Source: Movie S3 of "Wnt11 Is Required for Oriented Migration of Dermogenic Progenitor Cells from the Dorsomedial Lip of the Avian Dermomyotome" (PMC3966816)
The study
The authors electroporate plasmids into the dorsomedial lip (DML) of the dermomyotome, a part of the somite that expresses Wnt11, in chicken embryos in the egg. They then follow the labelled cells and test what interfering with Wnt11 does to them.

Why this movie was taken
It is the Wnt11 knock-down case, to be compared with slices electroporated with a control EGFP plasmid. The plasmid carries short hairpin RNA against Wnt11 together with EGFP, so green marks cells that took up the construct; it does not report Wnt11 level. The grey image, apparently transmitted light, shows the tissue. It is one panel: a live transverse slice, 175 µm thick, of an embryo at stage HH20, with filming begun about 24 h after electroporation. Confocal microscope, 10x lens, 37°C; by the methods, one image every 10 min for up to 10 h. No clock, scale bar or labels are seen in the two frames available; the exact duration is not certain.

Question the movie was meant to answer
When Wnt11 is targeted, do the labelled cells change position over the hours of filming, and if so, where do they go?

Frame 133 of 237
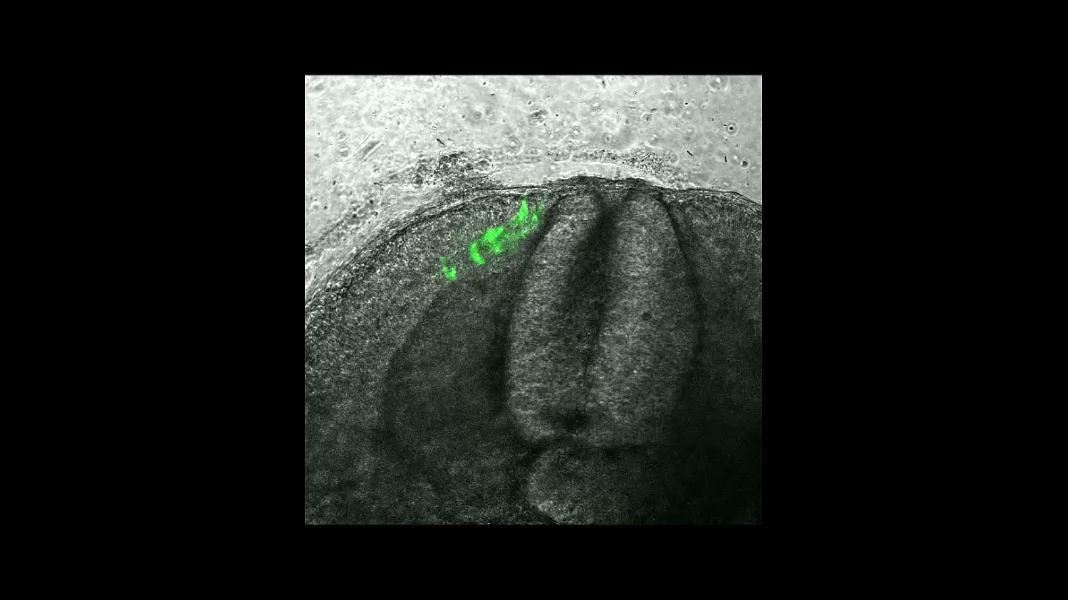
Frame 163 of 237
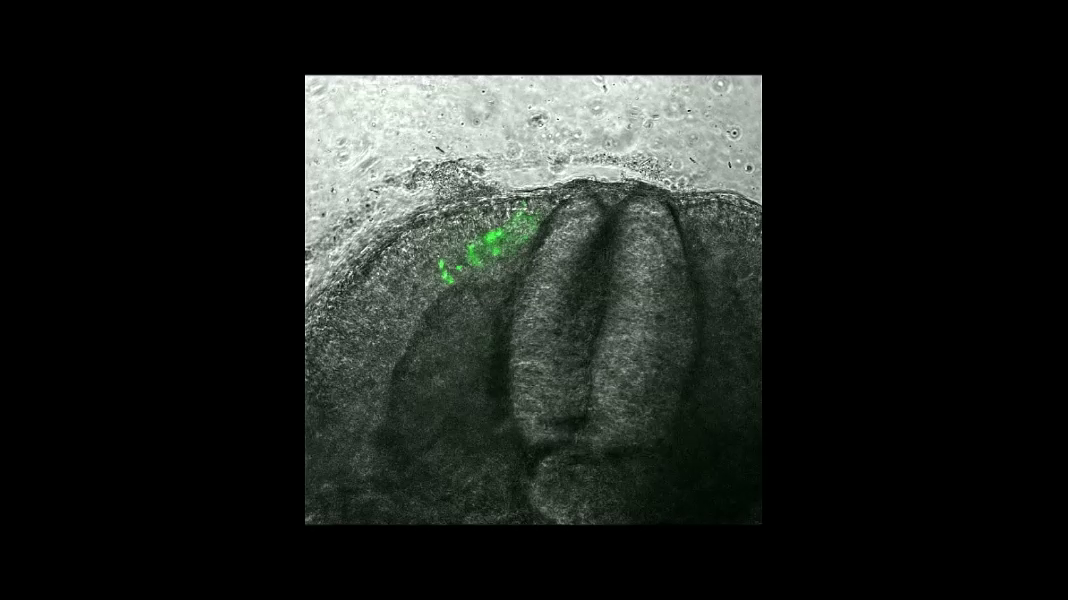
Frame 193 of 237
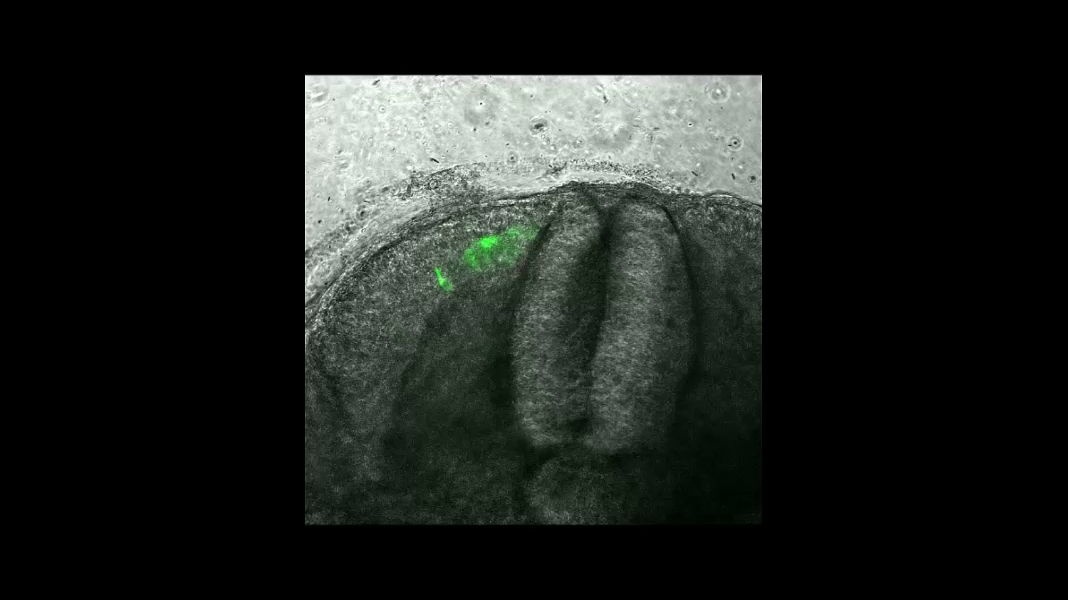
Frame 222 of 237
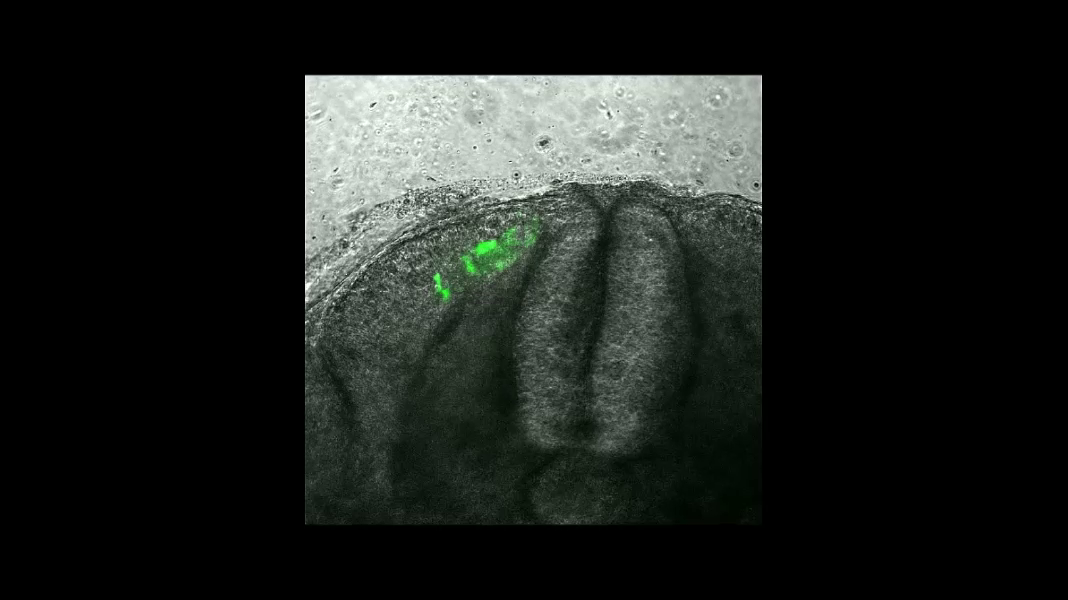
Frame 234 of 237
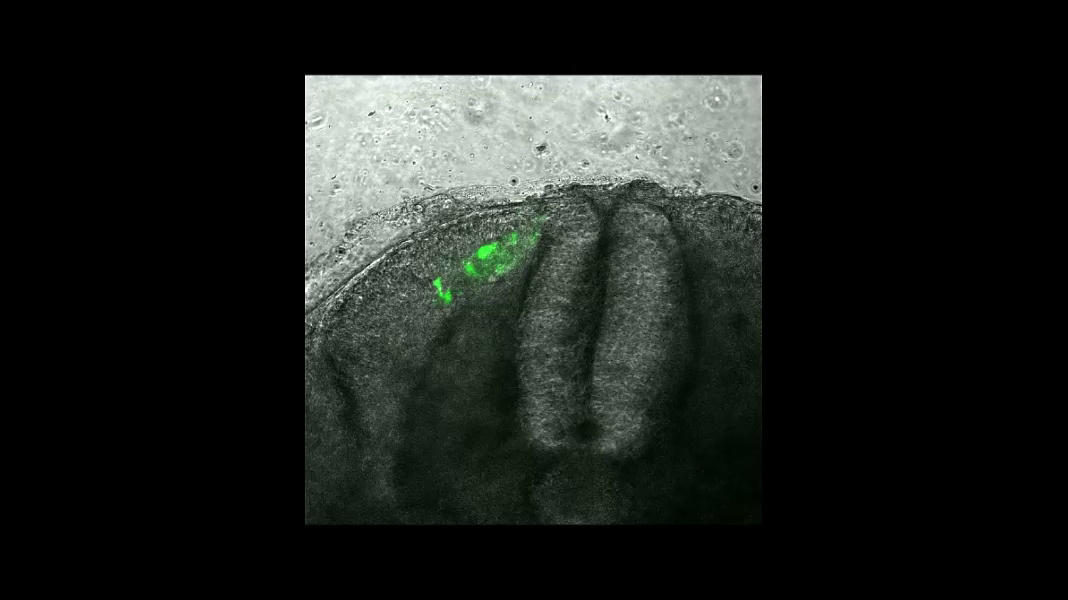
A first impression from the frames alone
Unlabelled columnar tissue comes to lie over the Wnt11-targeted cells where labelled cells first touched the ectoderm. Seen: at first the striped columnar epithelium is clear mainly lateral to the cluster, and the labelled strip reaches the ectoderm. From about frame 160, and clearly at 207-234, striped unlabelled tissue lies superficial to the cluster and extends toward the neural tube, while the label sits along its deep edge. Known: the dermomyotome's basal side faces the ectoderm and its apical side faces the myotome. Inference: targeted cells may lose their place in the lip and collect at the apical/deep side while unlabelled neighbours close over them. That would be sorting or displacement within a mosaic epithelium, not simple failure to move. Alternative: the focal plane moved to a level with few labelled superficial cells.

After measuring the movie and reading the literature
Labelled strip fades; covering tissue was already there
In one chick embryo slice with Wnt11 knocked down, a strip of labelled cells fades from just under the skin layer late in the movie, but the unlabelled tissue over most of the labelled group was there from early on, and the movie cannot tell whether the strip's cells moved, left the image plane or dimmed.

What cannot be tested comes first: there is one RNAi slice, one plane, no focus or gain record and no marker of all cells. The cause of the change below is therefore open.

The dorsomedial lip is the rolled medial edge of the dermomyotome, an epithelium beneath the ectoderm. The first reader suggested that Wnt11-targeted cells lose their place and unlabelled neighbours close over them.

One part is seen in 1 of 1 slice. A labelled strip pointing to the ectoderm fades between about frames 148 and 186. The shallow edge of medial label goes from 17-19 to 38 px below the surface, relative thresholds agree, and the strip dims far more than the adjacent cluster. A second, blob-based trace is noisier and puts part of the change earlier.

The covering is mostly not new. By eye, striped columns already lie over the lateral cluster at frames 40-120, and lateral label depth is steady after frame 40. Outermost contact was lost by about frame 24. Faint label still enters the striped layer at 204-208. I saw no neighbour advance.

The imaging was not constant. The brightest label dims from 142 to 87 and is 144 again by frame 201, while debris sharpness keeps falling. I favour a change of section geometry or focus, but several measurements go against certainty: the strip does not return with the cluster, the strip/cluster ratio is unchanged across the brightening as a gain change would give, correlation was steady at 156-190, and the correlation drop at 190-201 is inflated by a longer interval and a tight search range. Bleaching followed by higher gain is not excluded.

None of 3 other movies shows the effect. Label stays at the surface in S1 and its edge approaches it in S2, although the S2 median returns to its start; in dominant-negative S4 a labelled column remains close under the surface, with a noisy trace. These are different constructs, so the test is weak.

The source paper, the nearest paper I opened, reports that targeted cells remain in the lip or enter the myotome beneath a normal epithelium. Its RNAi series (Fig 4) stops at 8 h and already shows the ragged tip without comment. Medaka Wnt11 work concerns protrusions, not sorting. My searches matched titles and abstracts only. What is left as new is the timing of a strip's loss in one slice.

I commit to pre-existing covering plus imaging or geometry change at about 0.5, myotome entry 0.3, sorting 0.07.

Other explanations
1. Labelled cells leave the lip for the myotome with ordinary epithelium above, the authors' account: about 0.3. For: label lies on the deep side; paper finds RNAi cells in lip and myotome. Against: the tip fades in place, no cell was tracked inward.
2. Mosaic sorting, neighbours closing over targeted cells: about 0.07. For: selective, unrecovered loss of the strip. Against: lateral covering is early, no advancing neighbour seen, 0 of 3 other movies show it, label still enters the layer at 204-208. Untested: needs a marker of all membranes.
3. Bleaching or signal loss followed by a gain increase: about 0.08 as sole cause. For: strip/cluster ratio unchanged across the brightening. Against: the strip had faded more than the cluster. I earlier rejected bleaching because brightness returned; that is not sufficient.
4. Death of strip cells: about 0.05. Paper's TUNEL shows no increase in embryos; this slice untested.

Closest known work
Nearest, opened: PMC3966816, the source. Same: targeted cells are absent under the ectoderm and lie in lip or myotome. Different: no description of the strip's late loss or of covering tissue. Left as new: only the timing of that loss in one slice, whose cause is untested.
PMC9075960, opened in passages: medaka Wnt11 promotes dorsal protrusions and limits proliferation of dermomyotome cells. Same gene and tissue; no mosaic sorting in what I read.
PMC4917337, search opening only: Notch-triggered EMT carries selected chick epithelial somite cells into the nascent muscle. Not a Wnt11 knock-down.
PMC8047199, search opening only: myotome formation is impaired in Pax3 mutant embryos; not mosaic.

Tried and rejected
Structure-tensor stripe score: missed visible stripes, discarded. Two-image blend for frames 193-199: residual 9-10 grey levels, so a simple splice is not shown. Automated surface is noisy laterally and in S4. Fixed-threshold artefact: rejected by relative thresholds. Rejecting bleaching from the brightness recovery: withdrawn, since a gain change could produce it. Calling frames 190-201 a proven plane jump: withdrawn, because the interval is longer than usual and the search range was tight.

